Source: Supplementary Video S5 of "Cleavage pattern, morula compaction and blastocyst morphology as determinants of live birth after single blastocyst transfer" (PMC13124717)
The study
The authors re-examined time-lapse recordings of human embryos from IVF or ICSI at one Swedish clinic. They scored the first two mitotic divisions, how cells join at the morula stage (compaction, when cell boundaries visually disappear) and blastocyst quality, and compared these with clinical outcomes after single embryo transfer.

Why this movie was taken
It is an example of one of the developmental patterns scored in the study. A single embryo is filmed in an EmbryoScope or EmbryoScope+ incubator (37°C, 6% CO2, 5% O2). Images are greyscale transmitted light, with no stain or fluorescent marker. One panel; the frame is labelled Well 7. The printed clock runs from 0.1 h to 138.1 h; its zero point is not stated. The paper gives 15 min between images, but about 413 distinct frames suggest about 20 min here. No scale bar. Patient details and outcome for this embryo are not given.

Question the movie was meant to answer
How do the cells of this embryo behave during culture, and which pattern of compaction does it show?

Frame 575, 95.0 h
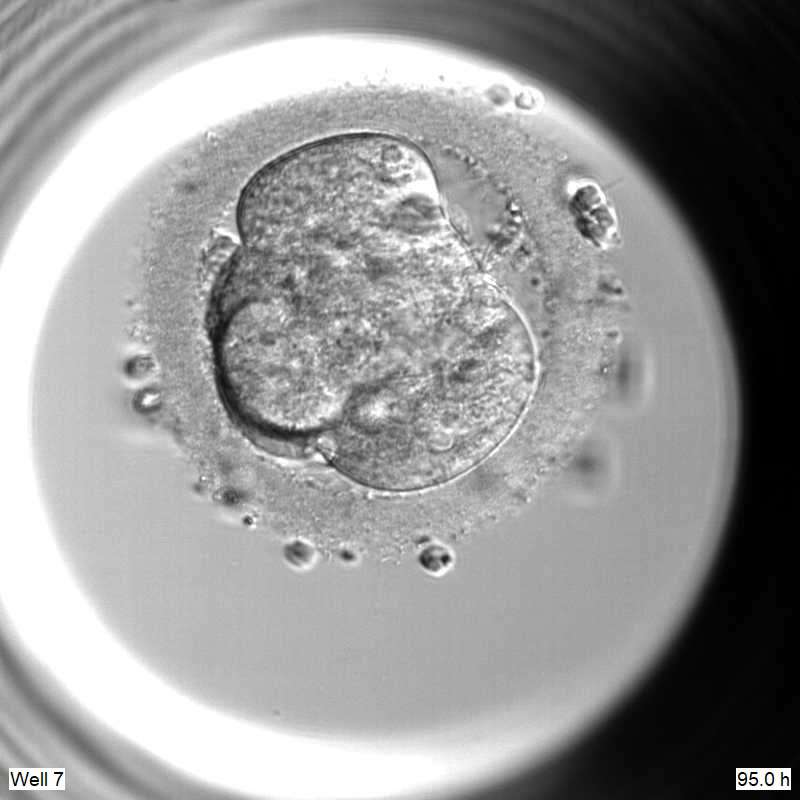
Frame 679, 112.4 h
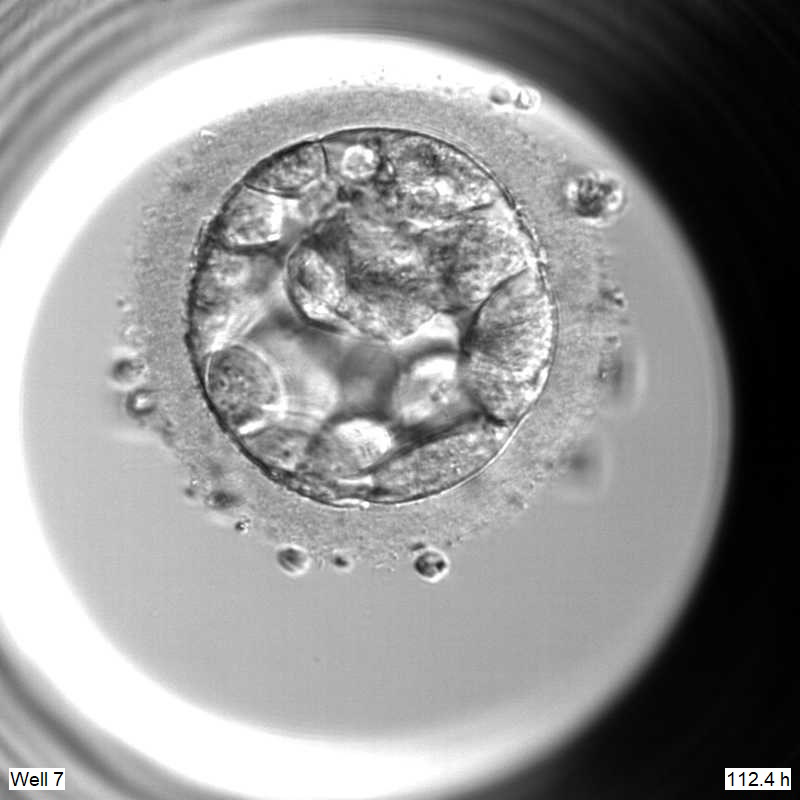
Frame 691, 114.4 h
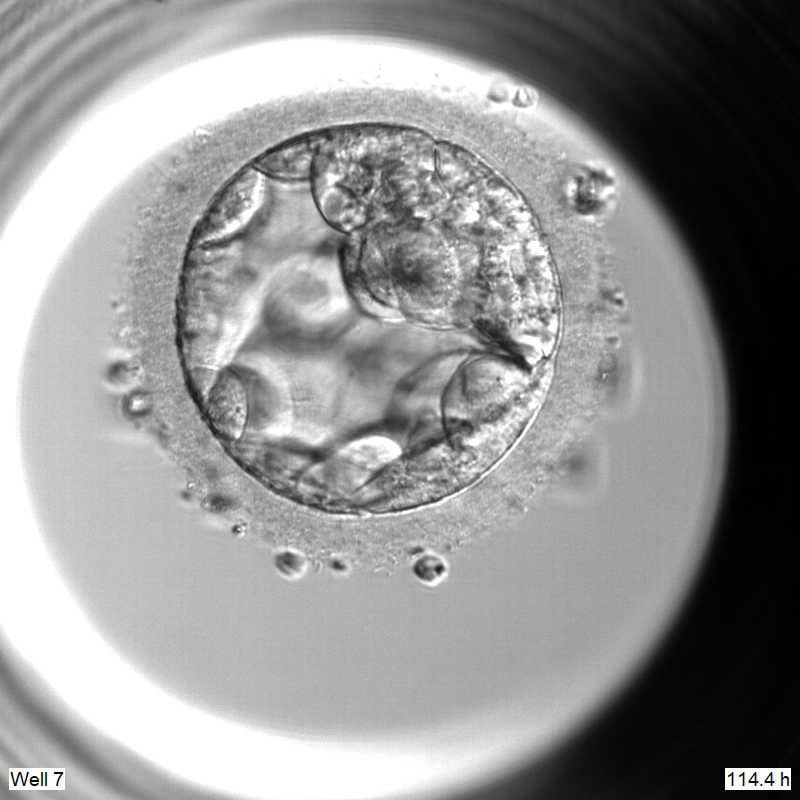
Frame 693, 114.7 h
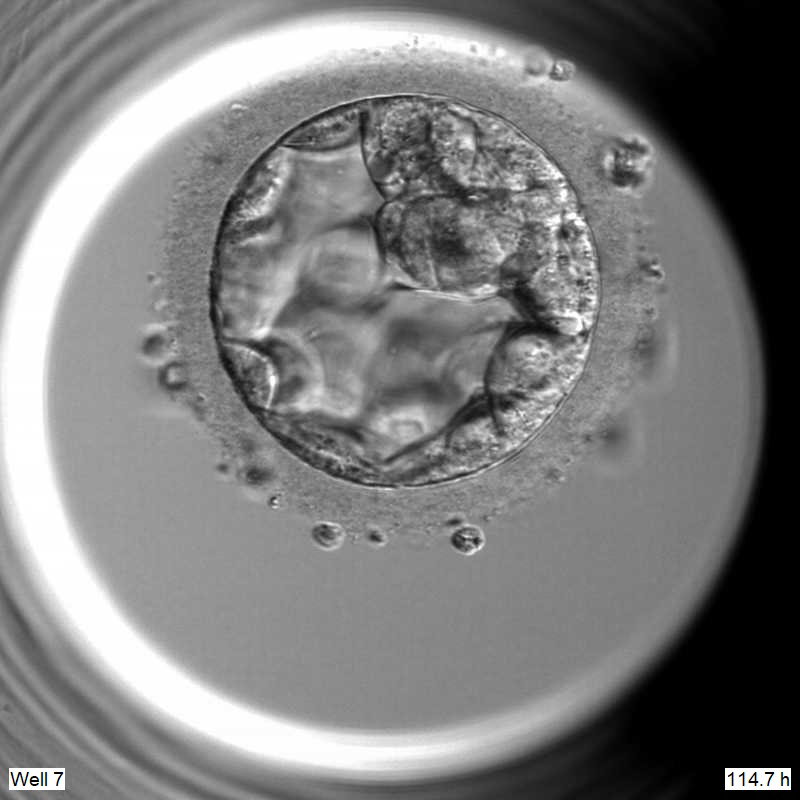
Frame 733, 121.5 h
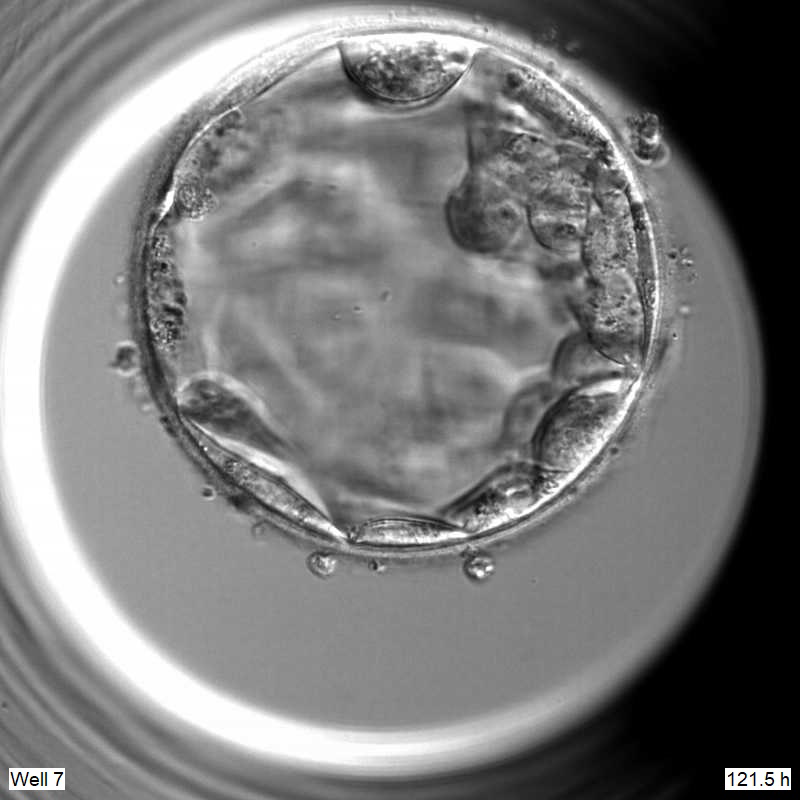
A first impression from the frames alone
A cell or cells left outside the morula fill with vacuoles on about the cavitation schedule, then rejoin the embryo. Seen: the lobe is granular with few clear bodies at 97.4 h, holds a cluster of them by 101.4 h, and has large, smooth, clear vacuoles at 105.4 h. The first clefts in the main mass were noted at about 102.4 h. The lobe is inside the outline by 109.4 h, and vacuoles remain in that part of the wall until about 114.4 h. Established: outer cells of mammalian morulae pump ions and water to form the cavity, and vacuolation can also be a sign of stress or degeneration. Inference: these may not be only damage vacuoles. A cell cut off from its neighbours could run the fluid-transport programme alone and store the fluid inside itself, then be usable again once re-attached. If so, vacuoles in outlying cells would report a fluid-transport clock that does not need compaction with neighbours.

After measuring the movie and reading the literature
One lobe outside a morula vacuolates, then rejoins
In one human embryo, a lobe of cells left outside the compacted ball filled with large clear vacuoles about two hours before the ball's own fluid spaces became visible and was later taken back inside its outline, but this happened in only 1 of 7 left-out cells or groups in three embryos, and its cause is untested.

The decisive tests of cause (vacuole contents, membrane pumps, cell health, inhibitors, focal stacks) cannot be run on this movie. The one that could, whether other left-out cells do the same, came out against a general rule: 1 of 7 outlying cells or groups in three embryos vacuolated at around cavitation.

When a human morula compacts, some cells can be left outside. Here a cell at the top pole stands apart by about 88 h, hangs by a narrow contact at 91-92 h, then presses back so closely that no border is visible at 94-97 h. At about 98 h a sharp border returns and the lobe, apparently now two cells, shows clear round bodies. They grow from small rings at 98.0 h to several of 45-55 pixels by 103-105 h. Texture rises only in the lobe, though that measure was too blunt to see the clefts. So the observation is real.

The timing is near cavitation, not locked to it. The first convincing cleft is at 100.4-100.7 h, about two hours after the first ring, and the clefts close again near 106-107 h while the vacuoles remain (clocks). Pale rings in another cell at 77-79 h may be nuclei or earlier vacuoles. The lobe is inside the outline by about 109 h and vacuoles can be followed until about 114 h; later fate is not shown.

A private fluid clock is possible in principle: mouse embryos reduced to one cell inflate vacuoles in a timely way (PMC8096435). But the right-hand outlying cell here, 4 of 4 in Video 1 and 1 of 1 in Video 3 stay without comparable vacuoles through cavitation. A late clear compartment in Video 3, from about 125 h, is ambiguous. These controls are imperfect, since they keep broad contacts or come from abnormal divisions, but being outside is evidently not sufficient.

The simpler reading is vacuolisation of a poorly integrated cell, as in 480 of 600 compacting vacuole-positive human embryos (PMC9627164): about 60%, against about 20% for autonomous pumping and 12% for internalised surface membrane. These are judgements.

The source paper uses the movie as an example of partial compaction; the passages searched, both figures and the supplement do not mention vacuoles. What I did not find in print, in a limited search, is the order vacuolation, clefts, rejoining in one human lobe, n = 1.

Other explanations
1. Cell-autonomous blastocoel-type pumping into internal vacuoles (about 20%). For: shown in mouse single-celled mutant embryos (ATP1A1 and AQP3 on vacuole membranes) and in fused embryos, with growth rates like controls (PMC8096435); timing here is close. Against: 6 of 7 outlying cells or groups do not vacuolate at cavitation. They are imperfect controls: they keep broad contact, could drain into a shared cavity, or come from abnormally dividing embryos (Videos 1 and 3).
2. Internalised apical or extracellular membrane after the 97-98 h loss of broad contact (about 12%; overlaps rival 1). For: coincidence with border re-formation; PMC8096435 discusses vacuoles after loss of adhesion. Against: no marker; the lobe was also narrowly attached at 90.7-92 h without making vacuoles.
3. Extracellular pockets between the lobe cells (about 5%). Against: several separate, round, overlapping profiles; one plane cannot exclude it.
4. Imaging artefact (under 1%). Against: persists about 16 h; background texture constant at 4.7-5.0.

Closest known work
Nearest: PMC8096435 (opened, passages), mouse Myh9/Myh10 mutants and fused wild-type embryos. Same: growing intracellular fluid vacuoles at the time of lumen formation without cell neighbours, called cell-autonomous; it cites occasional vacuoles in adhesion-defective mouse embryos. Differs: mouse, whole embryo as one cell, no rejoining.
PMC9627164 (opened, passages), 5,703 human embryos. Same: vacuole-bearing cells in or out of compaction (480 of 600 out). Differs: scored for development, ploidy and clinical outcome; passages read give no alignment to cavitation and no re-entry.
What is left as new: the order vacuolation, clefts, inclusion in the outline in one human lobe, n = 1.
Search results only, not opened: PMC10772106, PMC9883889, PMC13287814.

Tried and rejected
Automated circle detection (Hough) did not separate the obvious vacuole frames, so it was discarded. Band-pass texture detects the large vacuoles but not the visible clefts, so it was not used to compare onsets. Two display scripts stopped on missing even-numbered frames; only the right-cell sheet of a check was used, the rest was redone in a check. The first time axis was slightly off; times were recomputed and checked against printed clocks. Results against a cavitation-linked reading: 6 of 7 outlying cells or groups without vacuoles, vacuoles leading clefts, rings at 77-79 h in another cell, and narrow attachment at 90.7-92 h without vacuoles.

